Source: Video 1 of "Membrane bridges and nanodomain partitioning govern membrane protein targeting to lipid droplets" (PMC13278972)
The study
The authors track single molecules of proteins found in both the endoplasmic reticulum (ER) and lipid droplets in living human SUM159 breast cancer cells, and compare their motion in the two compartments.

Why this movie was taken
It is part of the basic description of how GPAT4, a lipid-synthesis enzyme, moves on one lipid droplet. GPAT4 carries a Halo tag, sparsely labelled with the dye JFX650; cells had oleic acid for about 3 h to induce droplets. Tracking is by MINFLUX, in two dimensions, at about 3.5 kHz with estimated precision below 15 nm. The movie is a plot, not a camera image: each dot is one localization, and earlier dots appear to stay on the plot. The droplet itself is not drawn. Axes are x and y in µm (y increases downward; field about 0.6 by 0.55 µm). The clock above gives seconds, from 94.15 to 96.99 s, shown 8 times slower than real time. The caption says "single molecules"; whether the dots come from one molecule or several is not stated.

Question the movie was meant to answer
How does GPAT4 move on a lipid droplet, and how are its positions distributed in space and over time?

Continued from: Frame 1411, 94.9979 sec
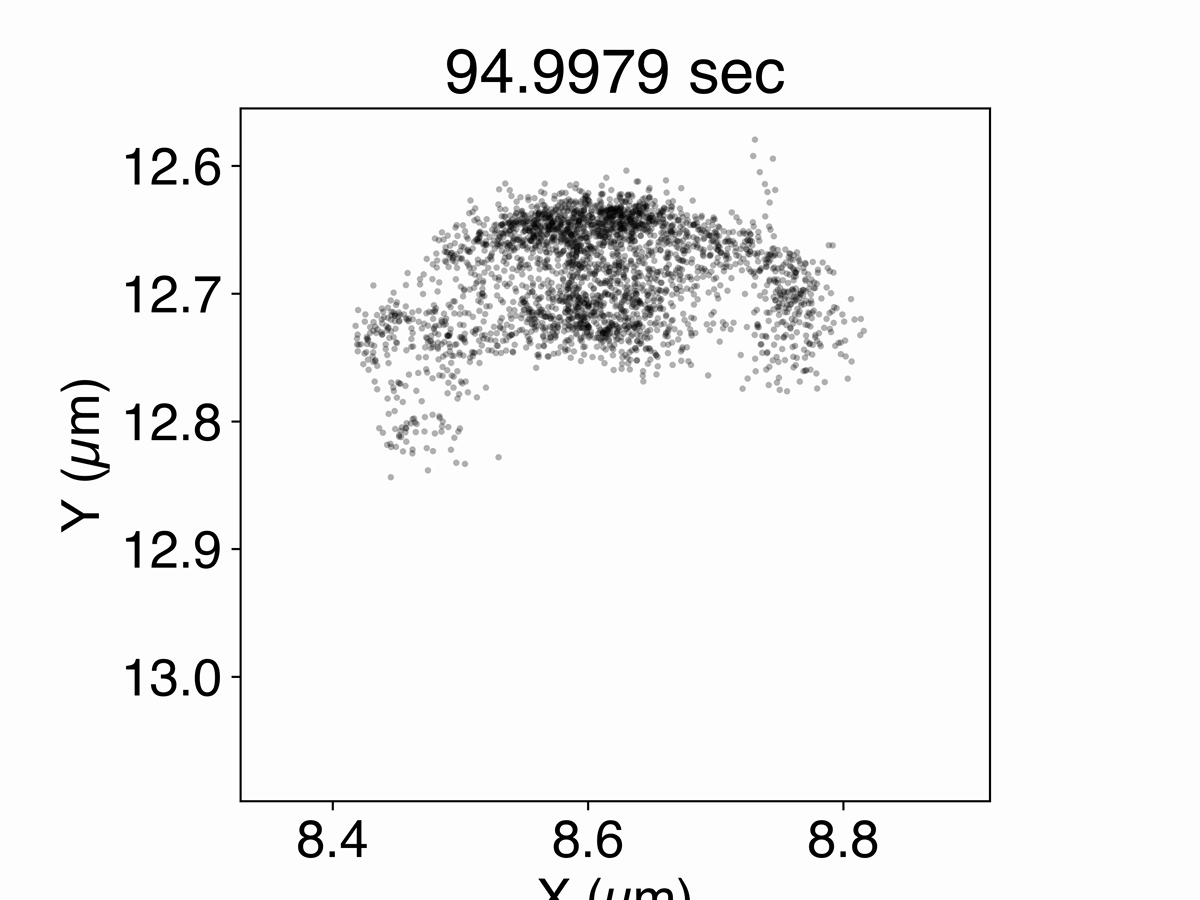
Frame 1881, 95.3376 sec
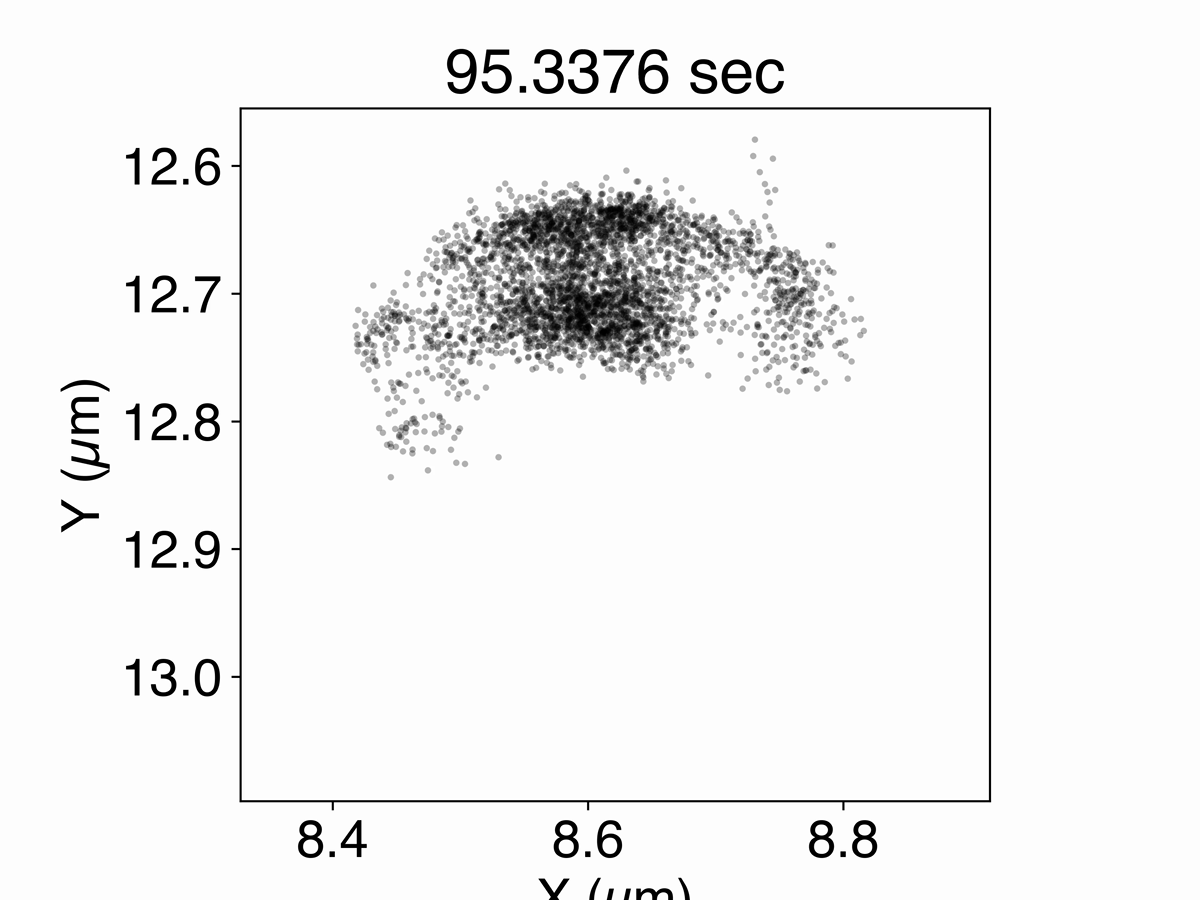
GPAT4 settles into a prolonged local stay on the droplet's face: until about 95.28 s nearly all its positions fall in the second dense zone, which fills in and broadens to roughly 0.15 µm. Its lower edge barely advances, while near 95.30 s the enzyme climbs toward the top and by 95.338 s thickens the left side of the zone and the membrane between it and the top. The flanks and outer string gain no clear positions.

From about 94.83 to 95.21 s the enzyme's mean position never leaves a circle 0.12 µm across. A free random walk on a droplet about 0.4 µm wide, at the enzyme's own short-step pace, would seldom stay so long, so temporary confinement is more likely than chance lingering. Over 10 ms its steps are nearly as large as before, and the zone is about ten times wider than the localization error. GPAT4 therefore seems loosely corralled, still moving within the zone, and not fixed to an immobile site. Crowding, repeated weak binding or a loose tether could do this; the plot cannot separate them.

The steady lower edge hints at a barrier, perhaps an ER contact, but a tracking limit remains possible.

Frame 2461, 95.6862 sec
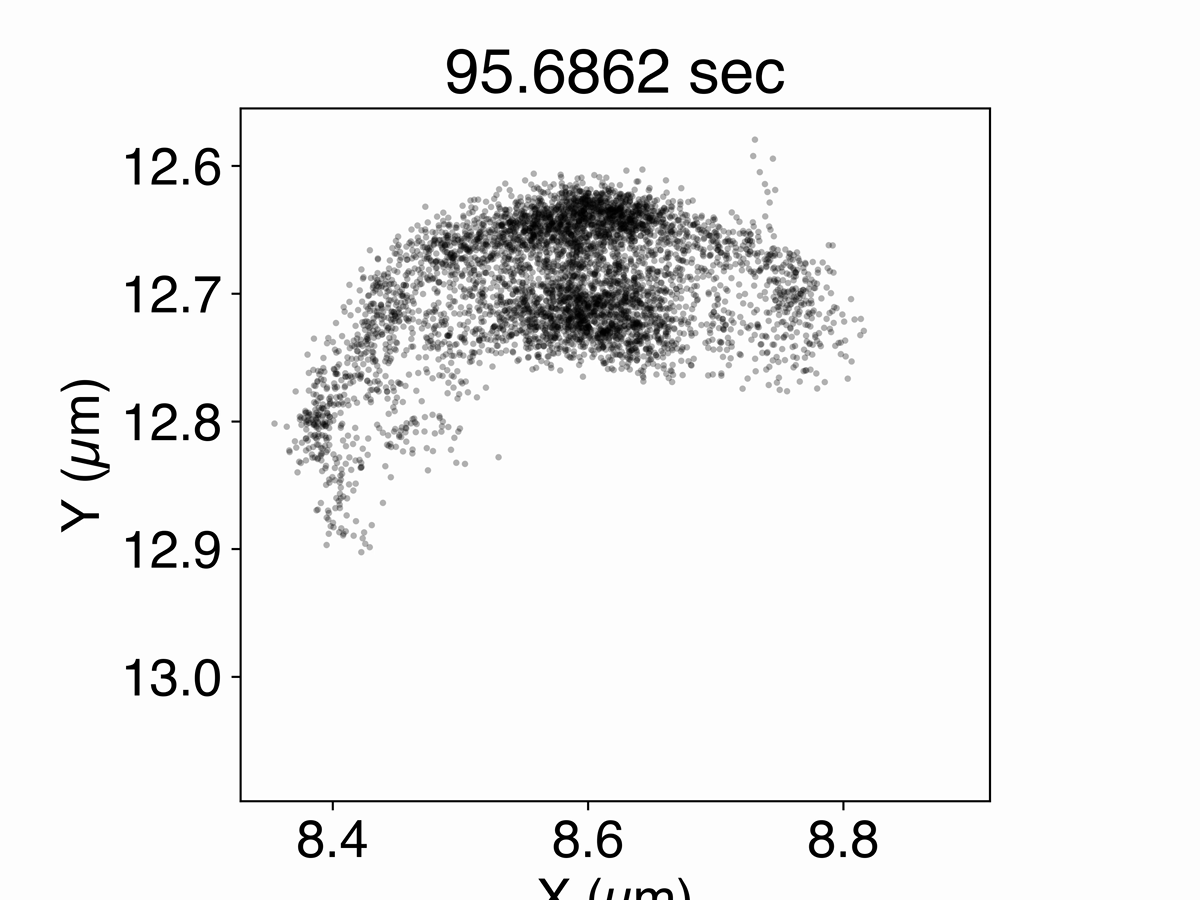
GPAT4 escapes its stay on the droplet's face, returns to the rim, and then explores the left flank farther than before. It first spends about 25 ms just right of the face zone, then reaches the top by 95.377 s and stays there for about 0.1 s, deepening the patch. It moves to the left shoulder and upper flank by 95.507 s, backs up to the shoulder by 95.532 s, goes down to a new cluster by 95.617 s, backs up again by 95.644 s, and reaches nearly 0.1 µm beyond the cluster at about 95.664 s before retreating. The release shows that the holding on the face was temporary, whether by weak binding, crowding or chance.

The earlier "left margin" now looks like interior surface, since the flank lies several hundredths of a micrometre farther out. Both flanks now suggest a rounded droplet about 0.45 µm across, although an ER tubule curving around it could give a similar band.

Tracking has followed GPAT4 well below the face zone's steady lower edge, which weakens a simple tracking limit there and shows that any barrier does not seal off the left side. The lower face and bottom rim remain unsampled. The repeated reversals on the way down the flank favor diffusion over directed transport.

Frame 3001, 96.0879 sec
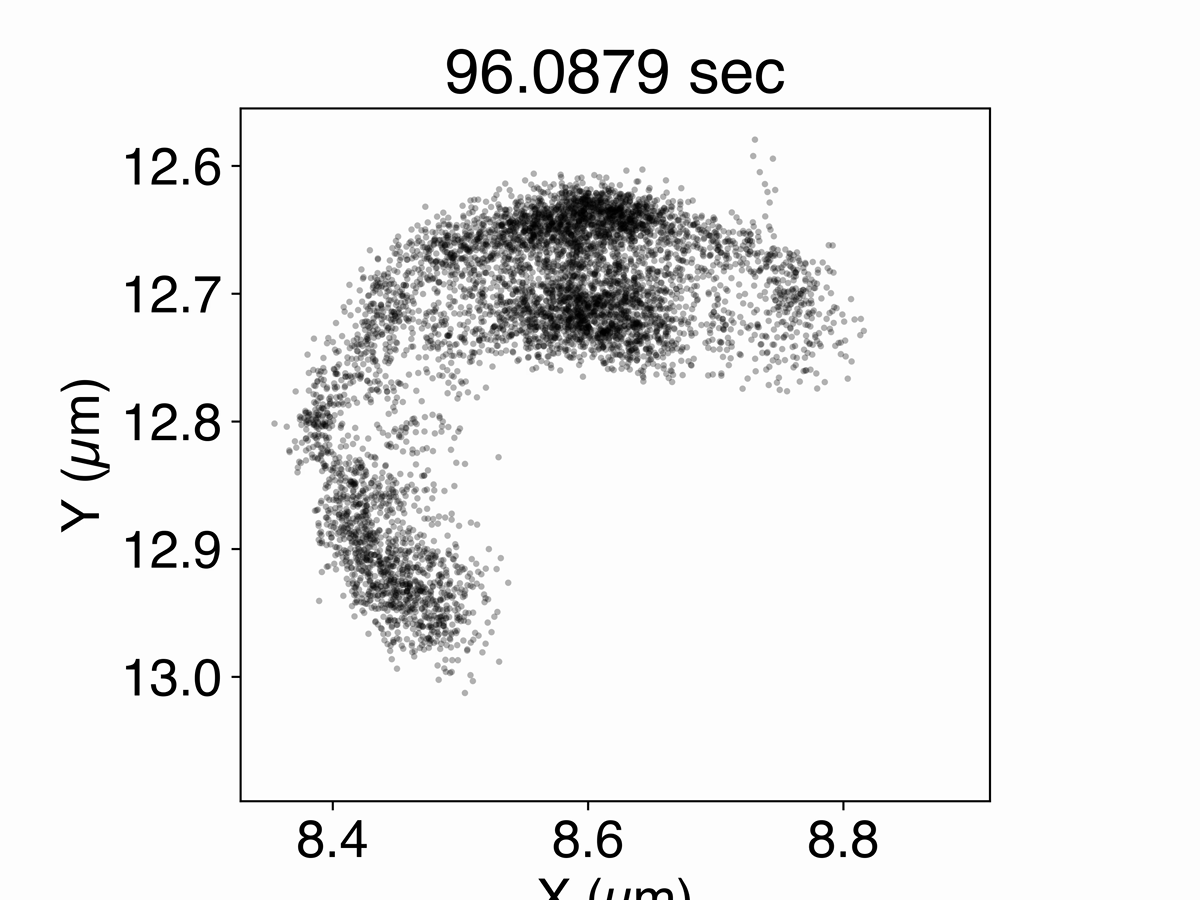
GPAT4 explores the lower-left part of the droplet, going back and forth instead of continuing around it. By 95.743 s it has moved about 0.1 µm farther along the rim and stays near that new end until about 95.80 s. By 95.814 s it is back higher on the flank, from about 95.88 s it spends most of its time in a dense band lower down again, and near 96.03 s it climbs about 0.08 µm once more before returning. These reversals argue against directed transport and fit diffusion.

The rim now curves inward beneath the flank, in line with the upper arc, strengthening the case for a rounded droplet about 0.4–0.45 µm across over a curving ER tubule. The lower part is therefore accessible, at least along this side.

Lingering for over 0.3 s in another region makes one special binding site less likely as a general explanation. GPAT4 probably explores the monolayer in local bouts, still moving within each. Between about 95.90 and 96.05 s positions arrive more slowly than usual, so the dye is probably dimmer, perhaps because the enzyme has moved along the curved surface away from the focal plane. The lower central face remains unsampled.

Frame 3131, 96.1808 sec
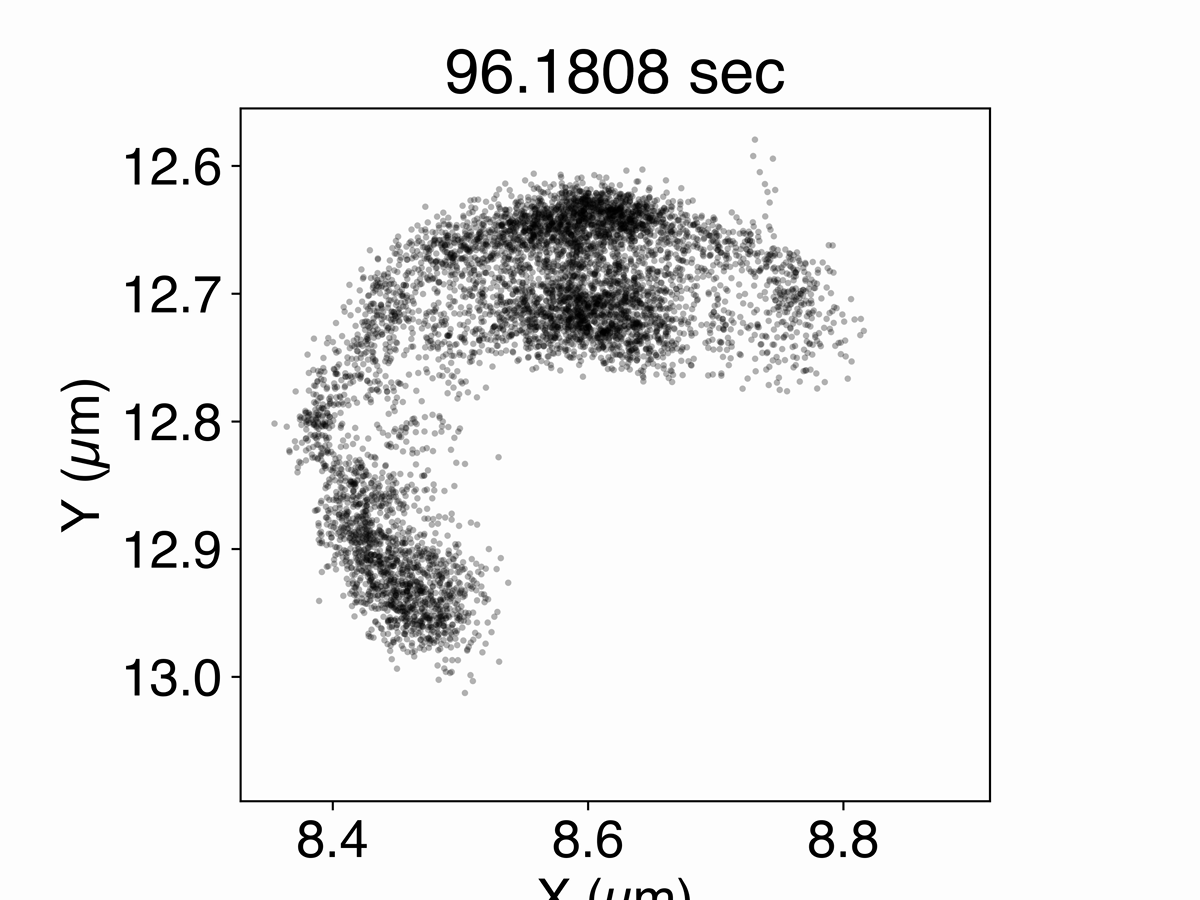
GPAT4 remains in the lower-left part of the droplet for these 93 ms, diffusing back and forth over membrane it has already visited. Apart from a brief climb of about 0.08 µm near 96.107 s, new positions first fill in the lower end of the band, up to about 96.142 s, and by 96.181 s they also thicken its upper half, roughly 0.07 µm back along the flank. The spread is several times the localization error, and its short steps are not much smaller than elsewhere, so the enzyme is probably still mobile and not bound to one fixed site.

Its stay here now exceeds 0.4 s, about as long as the stay on the face, which fits the picture of local bouts in changing places. The band's leading end does not advance, although GPAT4 returns close to it. This could mean a local obstacle, such as an ER contact or crowded proteins, but a random walk that turns back gives the same result. Movement toward or away from the viewer near the rim would also go unseen. The top, face, right flank and outer string gain no clear positions, and the lower central face is still unsampled.

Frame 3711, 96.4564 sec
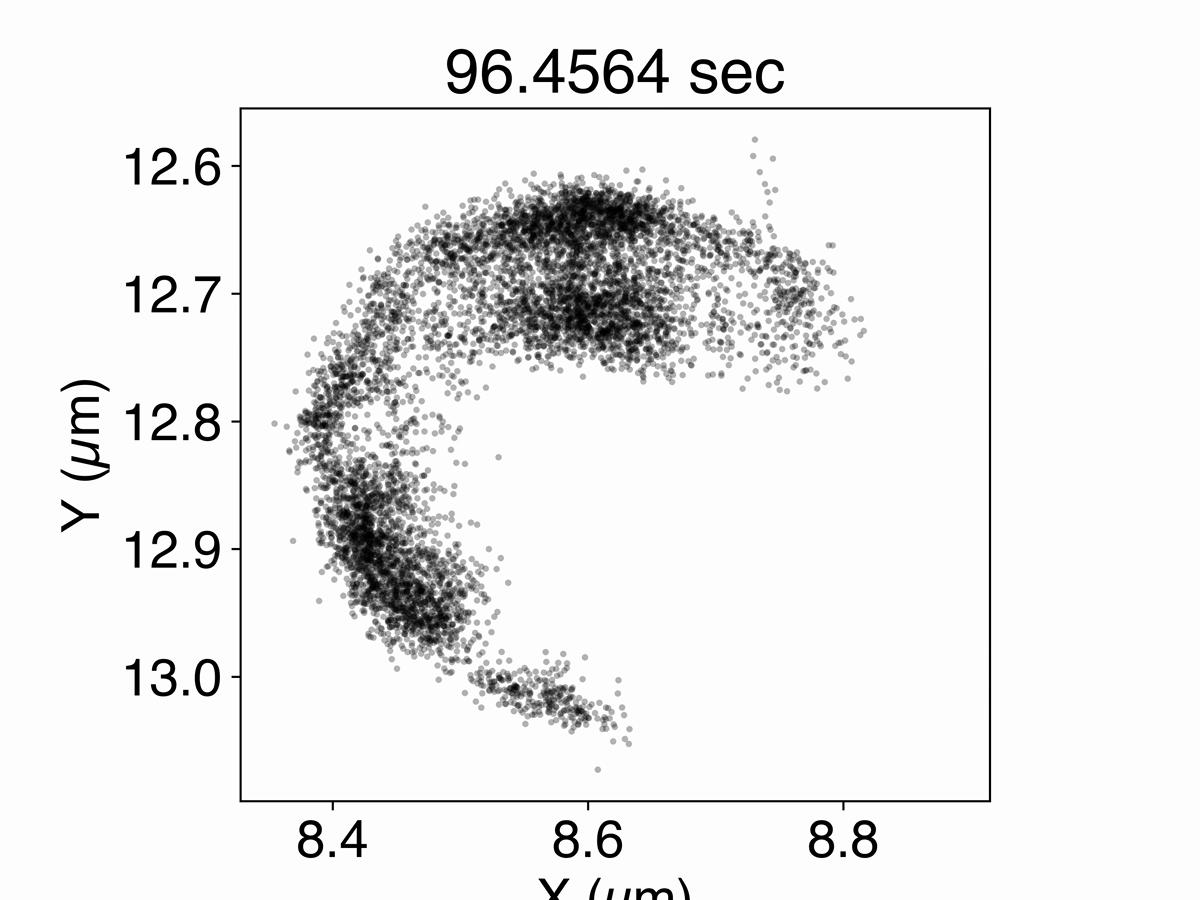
GPAT4 shuttles along the lower-left band and the left flank, then passes the old end of its territory and explores the bottom of the droplet. Until about 96.30 s it goes up and down within the band, visiting the lower end more than once. It climbs the flank by 96.31 s, returns to the band by 96.33 s, and climbs again by 96.36 s. From about 96.38 s it runs back down through the band, passes the old leading end by 96.413 s, and by 96.456 s its new positions form a narrow strip about 0.12 µm long, curving toward the bottom center.

Any obstacle at that end was therefore passable or temporary. From flank to bottom is roughly 0.25 µm in 35 ms, two to three times the enzyme's usual displacement over that time, so it seems to alternate local bouts with quick moves. New positions follow the whole route through the dense band without a break, which favors one molecule over a second one appearing at the bottom.

The strip extends the rim and makes the outline about 0.43 µm both tall and wide, strengthening the round-droplet reading. The central and lower-right surface remains unsampled.

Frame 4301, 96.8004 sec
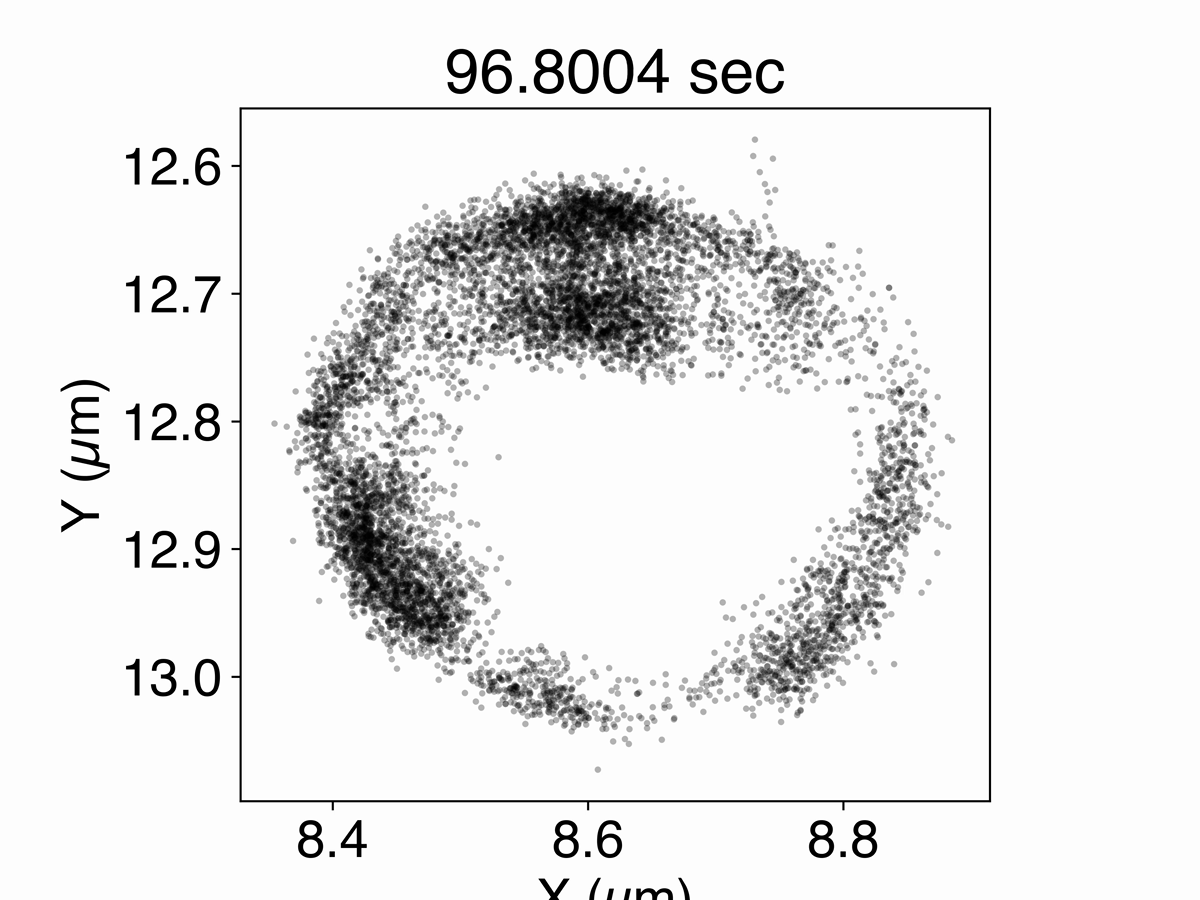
GPAT4 crosses the bottom of the droplet and then works up the lower-right flank, completing the ring. It covers the bottom, about 0.2 µm, in roughly 23 ms, nearly three times its usual displacement over that time, leaving a sparse but connected trail to a new cluster by 96.486 s; a single molecule explains this well. It then wanders locally: it reaches farther up the flank by 96.539 s, drifts back toward the bottom by 96.558 s and stays low until about 96.645 s, and climbs to meet its earlier right-side territory by 96.676 s. It goes down to the bottom right again by 96.760 s before climbing to the upper right by 96.800 s. These reversals again favor diffusion over directed transport.

The closed outline, about 0.49 by 0.42 µm, makes a droplet surface far more likely than an ER tubule, and the first right-flank positions lie partly inside this rim. Flattening a sphere enriches its edge but should not empty its center; chance undersampling, missed positions or restricted access could explain that gap.

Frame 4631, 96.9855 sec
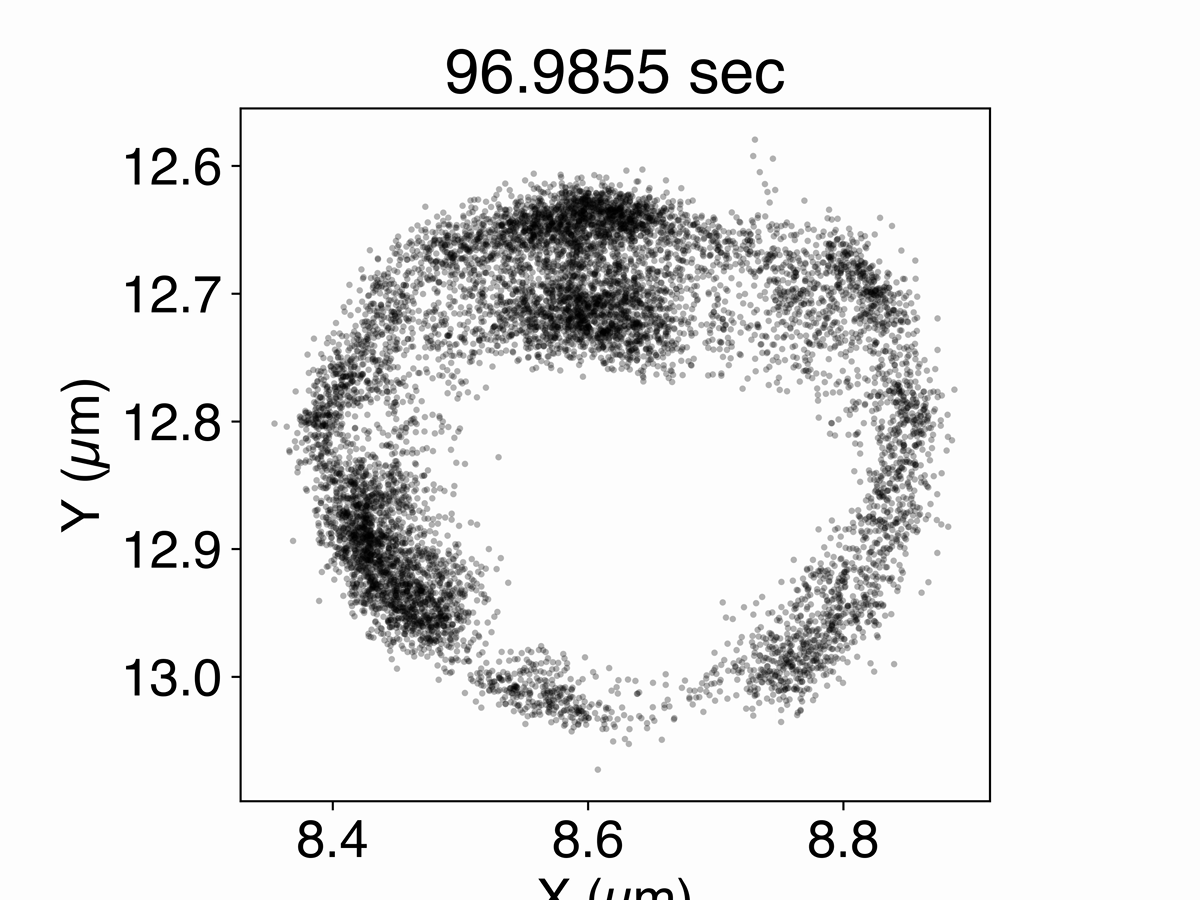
GPAT4 wanders back and forth along the upper-right rim. It is already on the shoulder by 96.805 s, dips down the flank by 96.835 s, and by 96.861 s has moved along the upper arc to near the base of the outer string. It then drops through the membrane just inside and reaches the flank about 0.1 µm lower, where it stays from about 96.90 to 96.93 s. By 96.941 s it is back up and builds a dense patch on the shoulder until 96.986 s, one of the tightest pauses of the record. Repeated reversals in 185 ms are what diffusion predicts, not directed circling, and the filled shoulder shows no lasting barrier there.

Over 2.8 s, the enzyme has explored nearly the whole visible edge of the droplet, mixing local bouts with quick transits. Different regions held it in turn, which fits wandering with brief confinement, perhaps from weak binding or crowding, better than one permanent site. Although GPAT4 has come back close to the base of the outer string, it has not followed it outward, so repeated exchange there was not seen. The center remains empty over a disc about 0.2 µm across; chance, missed positions or restricted access still cannot be separated.

